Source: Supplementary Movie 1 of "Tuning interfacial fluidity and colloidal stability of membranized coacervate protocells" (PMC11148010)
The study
The authors make cell-free model protocells, which are liquid-like coacervate microdroplets formed by phase separation of protamine and folic acid (Prot/FA, molar ratio 5:1). They coat the droplets with the polysaccharide dextran and test how dextran of different molecular weights, or enzymatic digestion of it, affects the properties of the coated droplets. There are no living cells in this movie.

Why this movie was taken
It follows freshly prepared droplets coated with 70 kDa dextran; a separate movie follows droplets coated with 250 kDa dextran. Red is rhodamine B, doped into the coacervate droplets; green is FITC-labelled dextran, which is added to coat the droplet surface. Single-panel two-colour fluorescence microscopy. The recording lasts 20 min, with real time printed at the top right; it plays at 100 times real speed and 5 frames per second, so frames are about 20 s apart. Scale bar 10 µm.

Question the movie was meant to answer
How do the droplets and their dextran coating behave over 20 min with 70 kDa dextran?

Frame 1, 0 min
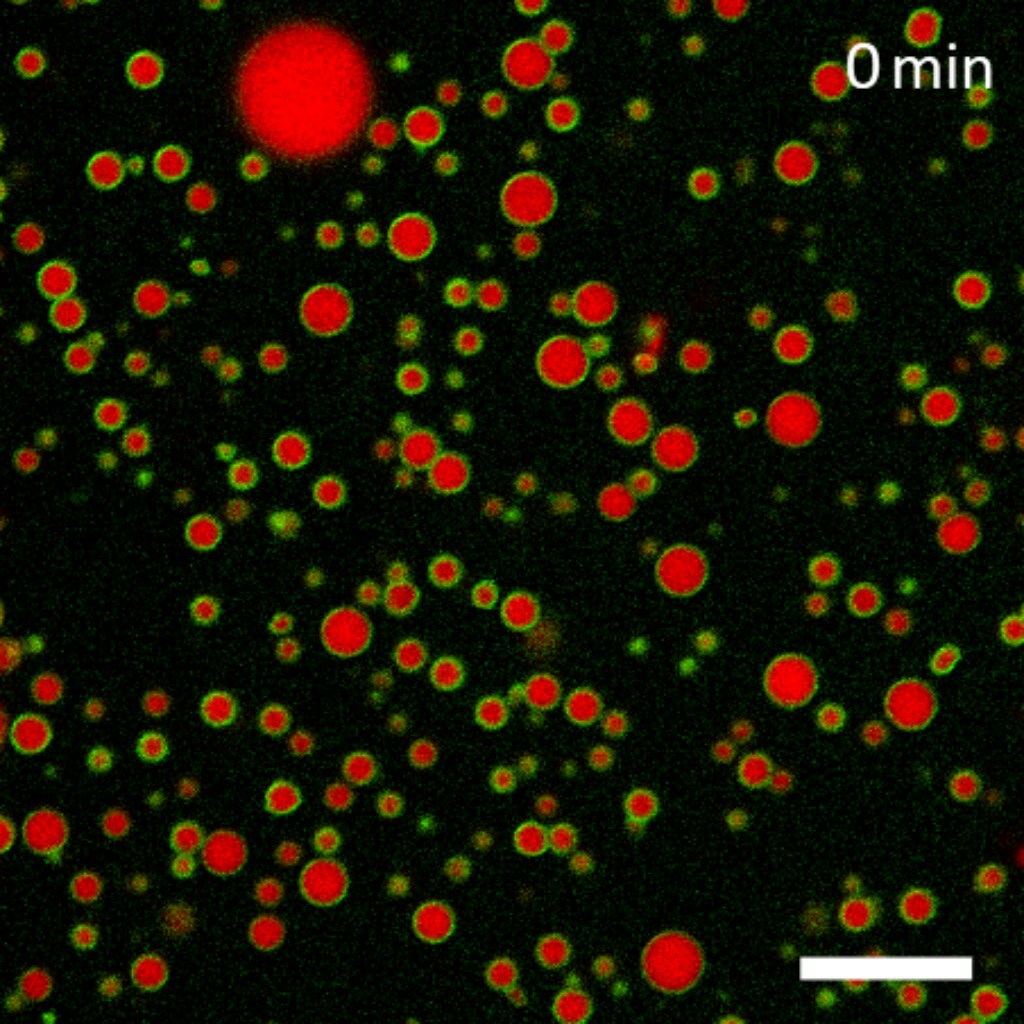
The protocells here are coacervate droplets: positively charged protamine and folic acid condense out of water into a dense, liquid phase that takes up rhodamine B. Bare droplets of this kind fuse on contact, because merging reduces their total surface and so their interfacial energy. Dextran added from outside gathers at the droplet surface as a polymer shell, with no lipid bilayer, and can slow fusion by keeping the two liquid interiors apart. How well it does so probably depends on how firmly the chains hold on and how freely they move along the interface; the movie tests this for 70 kDa chains over 20 min.

At the start, the population is dispersed and coated. Nearly all droplets are round, as expected for liquids under surface tension, and most are about 1–3 µm across. FITC-dextran forms a rim around the rhodamine-filled cores with little signal in the surrounding solution, so the polymer has partitioned to the interface and has not obviously mixed inside. Several droplets already touch as pairs or small clusters yet keep separate cores, so contact has not led to immediate fusion. One droplet about 8 µm wide shows almost no dextran rim; it may be thinly coated, perhaps after earlier fusion, or its edge may lie out of focus.

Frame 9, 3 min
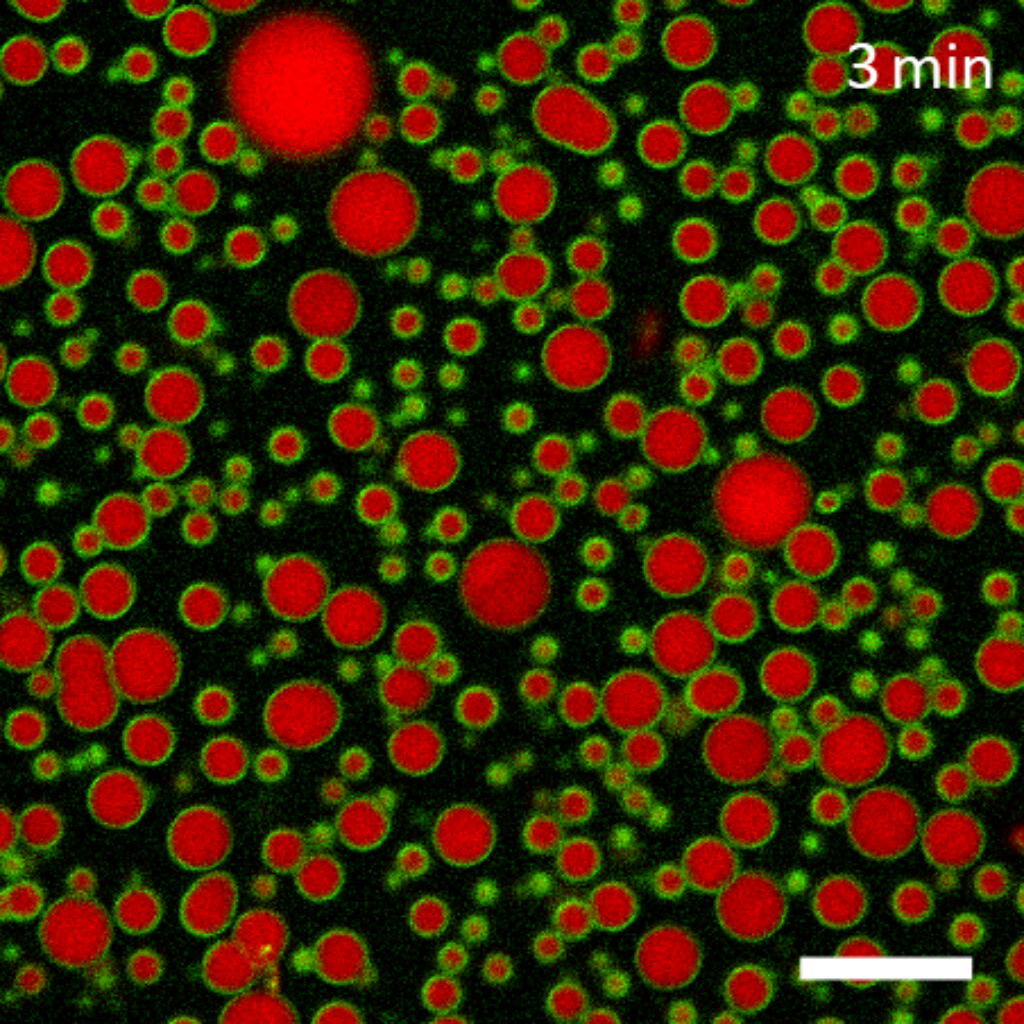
The 70 kDa coat is slowing fusion at some contacts but not preventing it. More coated droplets have entered the imaged plane, most likely by settling, because droplet number peaked near 2 min and rhodamine-filled area rose from about 13% to 33% of the field, whereas fusion alone only lowers the number. Crowding then brings droplets into contact, and some merge: two-lobed and oval droplets with one continuous rhodamine core appear, and several such shapes rounded up within about 40 s as surface tension pulled the joined liquid toward a sphere. Many others touch yet stay separate.

FITC-dextran still rims the merged outlines, with no obvious dextran wall left across their cores. The chains have probably slid out of the contact zone or been displaced, so the coat behaves as a fluid layer here. Near the centre, a bright and a dimmer droplet joined at about 2 min and were round within 20–40 s, yet one side still holds more rhodamine: the dye spreads through the dense core far more slowly than the shape relaxes. About ten droplets now exceed 4 µm, against one at the start, though some settled in already large.

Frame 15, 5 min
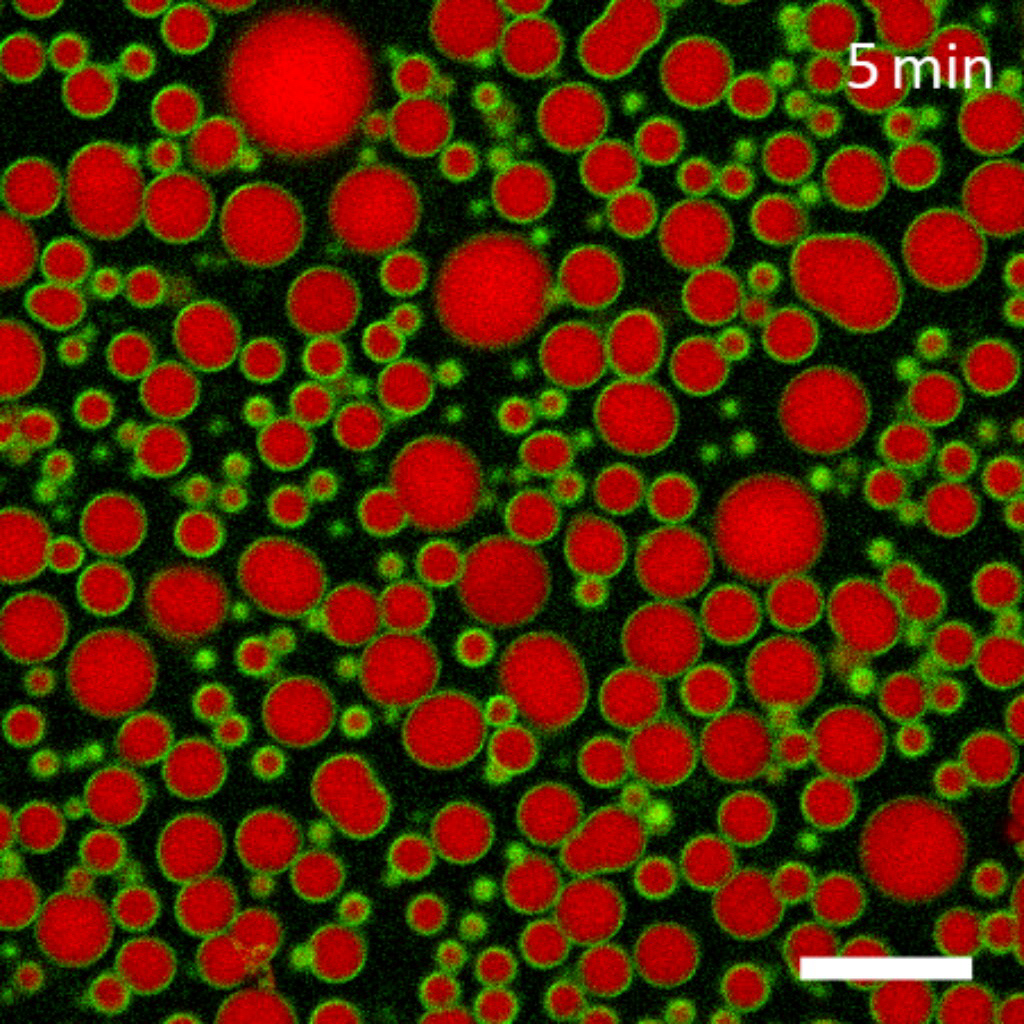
Fusion has become the main way the protocells change, and it runs in two steps: a variable wait at contact, then quick relaxation. Near the centre, two touching droplets joined through a broad neck within about 20 s, were one oval by 40 s and were nearly round by 60 s. A roughly 6.5 µm product nearby lost most of its elongation over about 40 s, and droplets of 3–4 µm relax faster still. Once the interiors connect, surface tension drives flow against viscosity, so these coacervates remain liquid and the 70 kDa coat does not hold them in shape. The wait probably reflects dextran and trapped water clearing from the contact; many pairs still touch with separate cores.

Small droplets have thinned out and about a dozen now exceed 5 µm, against four at 3 min. Rhodamine-filled area still rose although merging reduces summed cross-section, so settling probably continues. FITC-dextran rims most merged droplets, consistent with a mobile coat spreading around each new surface.

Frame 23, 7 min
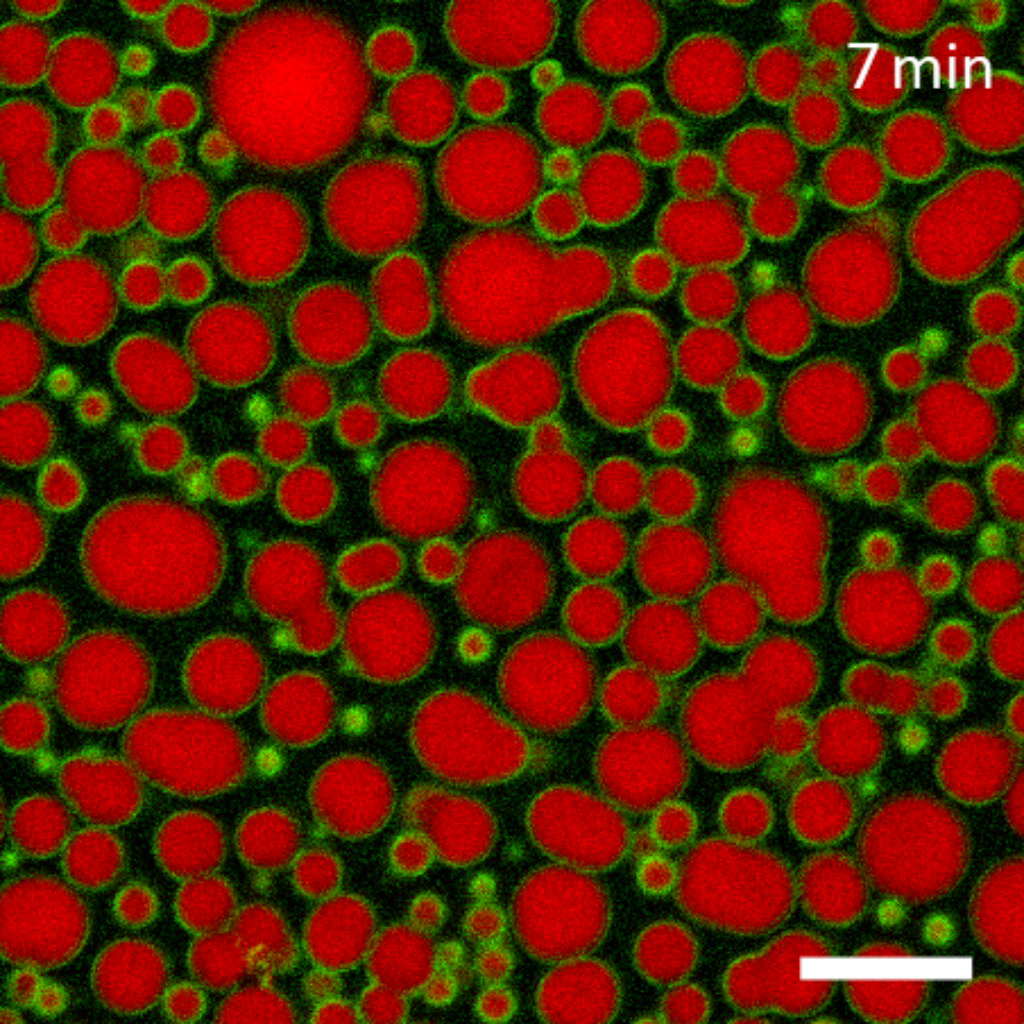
The population is now coarsening through cascades, in which fusion products fuse again before they have fully relaxed. Left of centre, one droplet took in a smaller neighbour and rounded up within about 40 s, while a touching pair beside it merged into an oval. These two products then joined into a droplet about 8 × 7 µm, still oval roughly 1 min after its neck formed. Across the field, elongation fades with an e-fold time of about 17 s in 3–4 µm bodies, 26 s in 4–6 µm bodies and 50 s in 6–9 µm bodies. Viscous liquid must flow farther in a larger droplet while surface tension drives it less strongly; fusion time also scales with radius in other condensates (PMC8514506). The largest droplet also absorbed a neighbour, growing from about 8.4 to 9.3 µm.

The coat still imposes an uneven delay: right of centre, several droplets stayed in contact with separate cores, while a nearby contact opened into a broad neck. Local coat density or drainage probably decides which contacts fail. Fusion removes surface, so retained FITC-dextran should become denser, yet large droplets show no clearly brighter rims. Some chains may leave the interface, though a focal plane off the equator would also soften the rim. The two-tone droplet near the centre has evened out its rhodamine only now, about 5 min after its halves joined.

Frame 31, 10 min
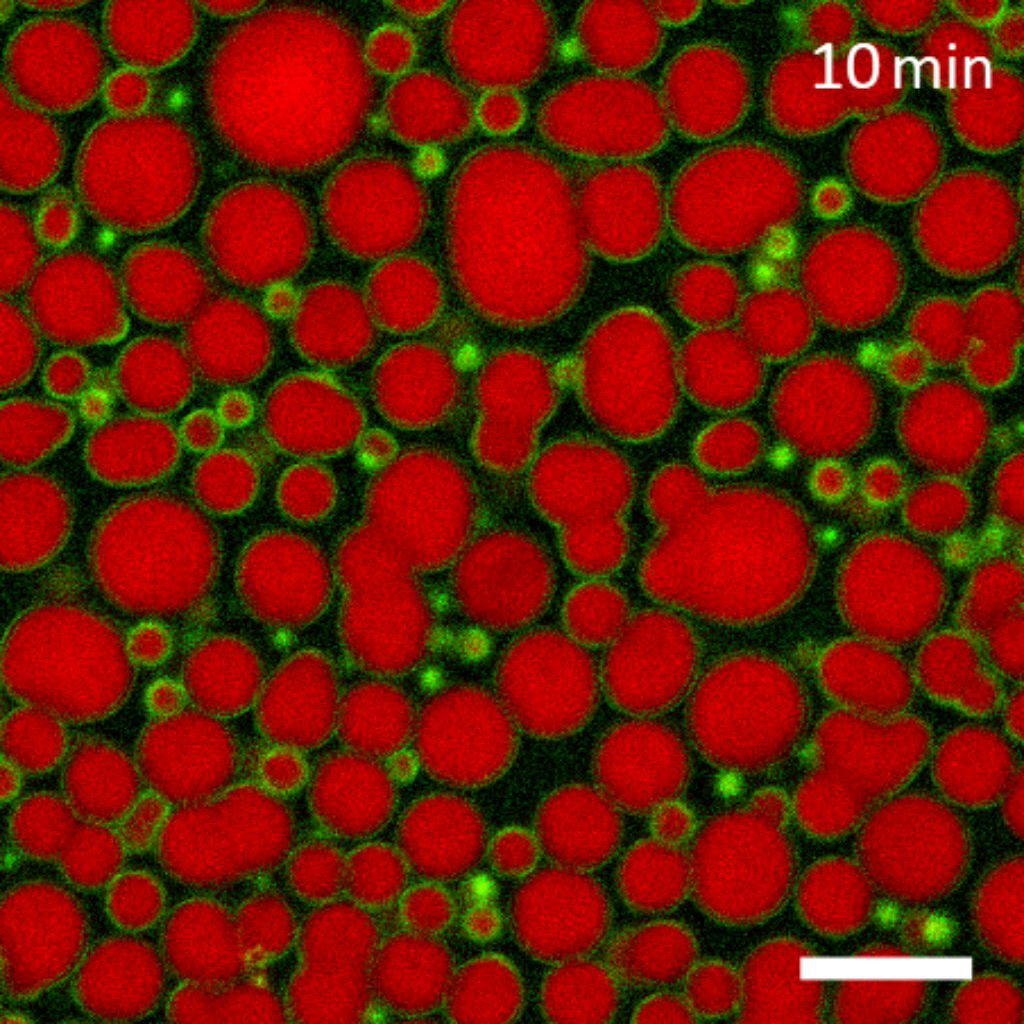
The droplets keep coarsening, and fusion cascades are now building bodies as large as the biggest droplet at the start of the interval. Above centre, a droplet about 7 µm wide finished taking in one neighbour, then joined the 6 µm droplet above it; the product is a blunt oval of about 8 × 10.5 µm, still not round more than 1 min after the neck formed. Over a similar time, a pair of about 3 µm droplets nearby went from first neck to nearly round, so size still sets relaxation within one field. Size is no longer the whole story: bodies of 3–4 and 4–6 µm now round up about 1.5 times more slowly than bodies of the same size did in the previous interval. The interiors still flow, but the core may be thickening, or the coat may be stiffening or lowering the interfacial tension. Right of centre, a large product absorbed a neighbour and then opened a neck to another before rounding.

Contact is still not enough for fusion: several neighbours press together with separate cores. Tiny FITC-dextran-rich bodies with little rhodamine persist among the growing droplets; they may be thickly coated small droplets caught off-centre or dextran-rich material shed during fusion. Large-droplet rims look fainter, but they brightened and faded together within the interval, suggesting focus shifts rather than coat loss.

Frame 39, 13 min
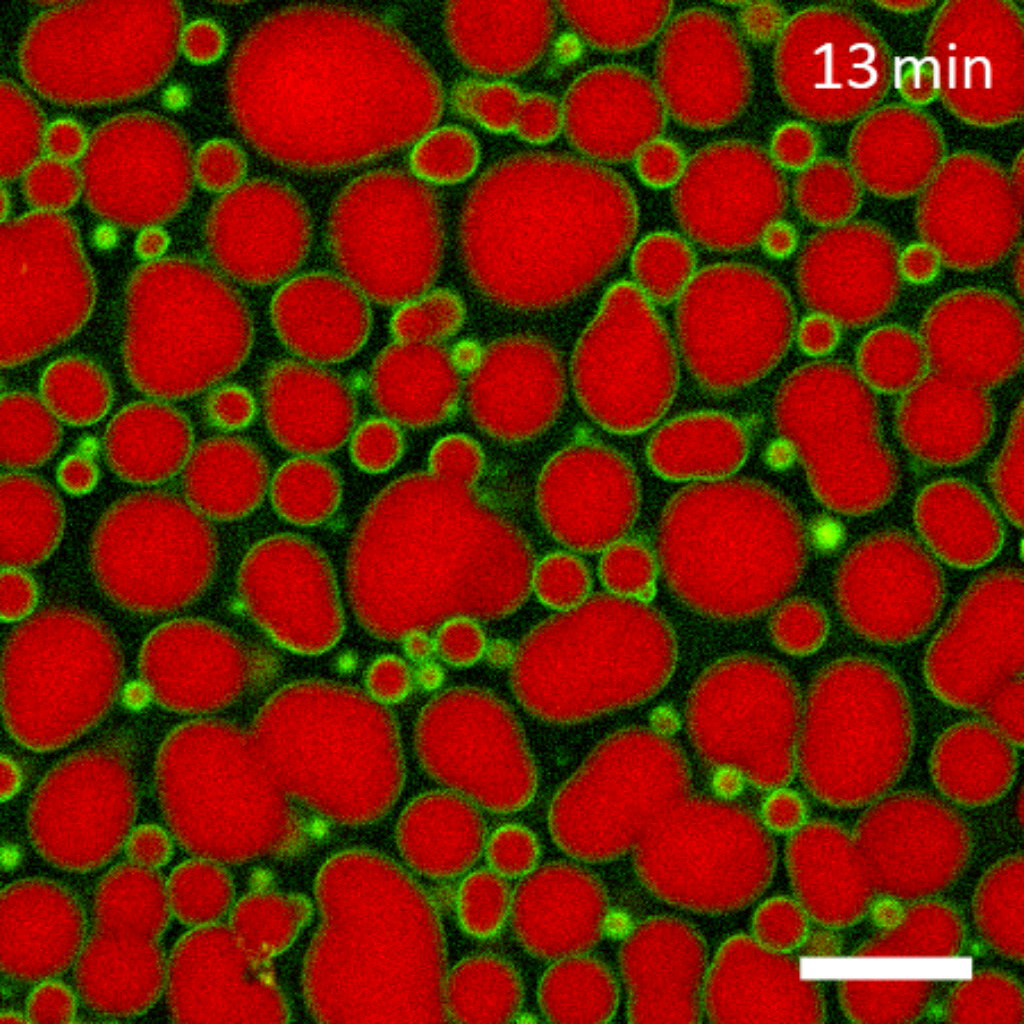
The merging interiors show again that the cores mix more slowly than they join. Near the centre, the three-lobed product from 10 min relaxed into a smooth oval, then fused with the former two-tone droplet, which had sat there for about 9 min holding some 12% less rhodamine than its peers. Their outlines merged within about 20 s, but the dimmer patch was still clear roughly 1 min later, inside a body about 10–11 µm wide. Surface tension drives the joining, whereas the dye must even out by diffusion and internal flow, probably slowed by the dense, viscous protamine/folate phase. A height difference between the droplets could exaggerate the contrast.

Cascades continue: the largest droplet took in a neighbour and is still egg-shaped, about 12 × 9 µm, more than a minute later. Relaxation keeps slowing at fixed size as well: 4–6 µm bodies now need more than a minute to lose most of their elongation, against about 25 s at 7 min. FITC-dextran rims are clear again, supporting the earlier focus explanation for their fading. Small droplets with bright rims still sit unfused against large bodies; the brightness could mean a denser coat, or small droplets may simply be cut nearer their equator.

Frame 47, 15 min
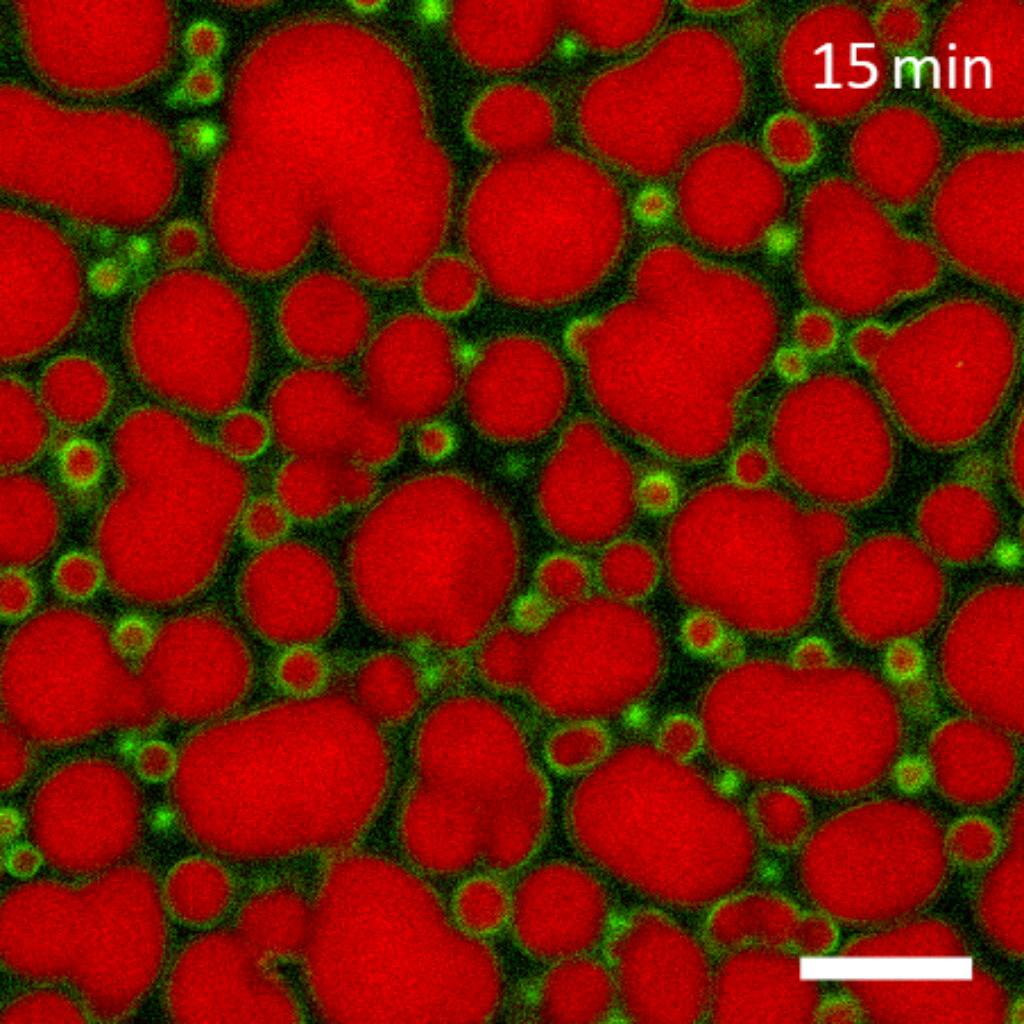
Fusion has reached the largest protocells, so single cascades now join several large droplets faster than the product can round up. Two neighbours of the biggest droplet each absorbed a small droplet, then both opened into it within about 40 s. The resulting three-lobed body is about 14 × 15 µm and keeps a deep cleft, which surface tension has yet to fill. Right of centre, another cascade built a lobed body about 12 µm wide.

Brightly rimmed small droplets also fuse, so a bright rim alone does not protect them: one pair at the left went from dumbbell to nearly round in just over a minute, and others entered large neighbours. That pair made a body under 3 µm across with an e-fold relaxation of about 50 s, several times slower than bodies of that size in the first minutes, so the slowing is not only a matter of size. Some entering lobes kept brighter rims than their hosts for at least tens of seconds, so FITC-dextran may spread slowly over the shared surface. The central body has nearly rounded, yet its dim rhodamine patch remains visible, supporting slow internal mixing. Current rim softening looks like focus drift.

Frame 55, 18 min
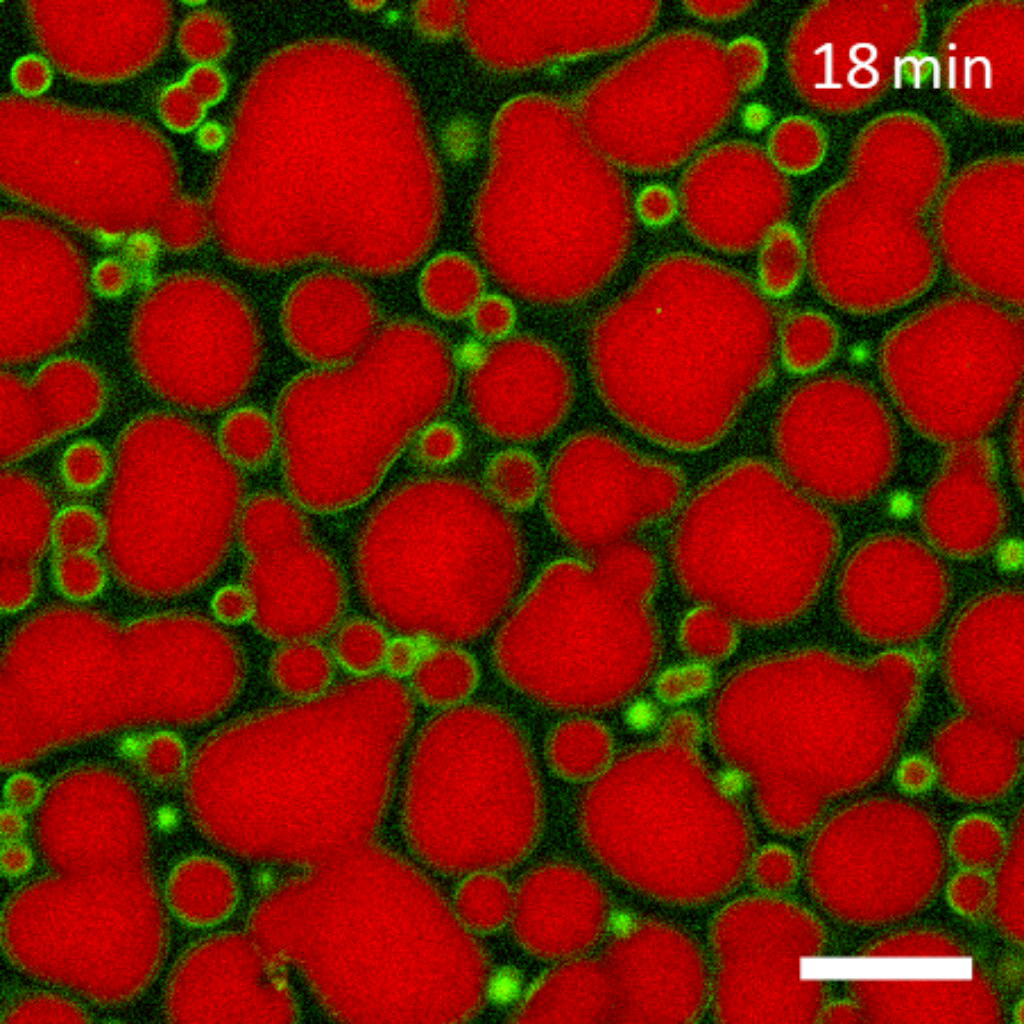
Fusion still outpaces rounding, leaving many large protocells as lobed bodies. Surface tension reduced the deep cleft of the big three-lobed droplet to a shallow dent over about 3 min, and the body is still blunt, about 13 × 13.5 µm, so local curvature still drives flow. Overall shapes, however, have almost stopped relaxing: bodies of 6–15 µm lose only about 2% of their elongation per 20 s, where 6–9 µm bodies lost about a third at 7 min. Core ageing, a crowded dextran coat, contact with neighbours or spreading on the chamber floor could each cause this. New mergers continue: the cluster above the central droplet became one bean-shaped body, and at the left two large neighbours joined into an elongated one.

Small droplets repeat the wait. One brightly rimmed droplet sat beside a pear-shaped neighbour for over a minute before opening into it as a lobe. Another, absorbed below, left a brighter FITC-dextran flank that has lasted more than a minute, supporting slow spreading of the coat; locally crowded dextran may also slow smoothing there. The central droplet is now round but its dim rhodamine patch is still there, more than 6 min after the cores joined. It looks fainter in some frames only because focus shifts, so mixing is far from complete.

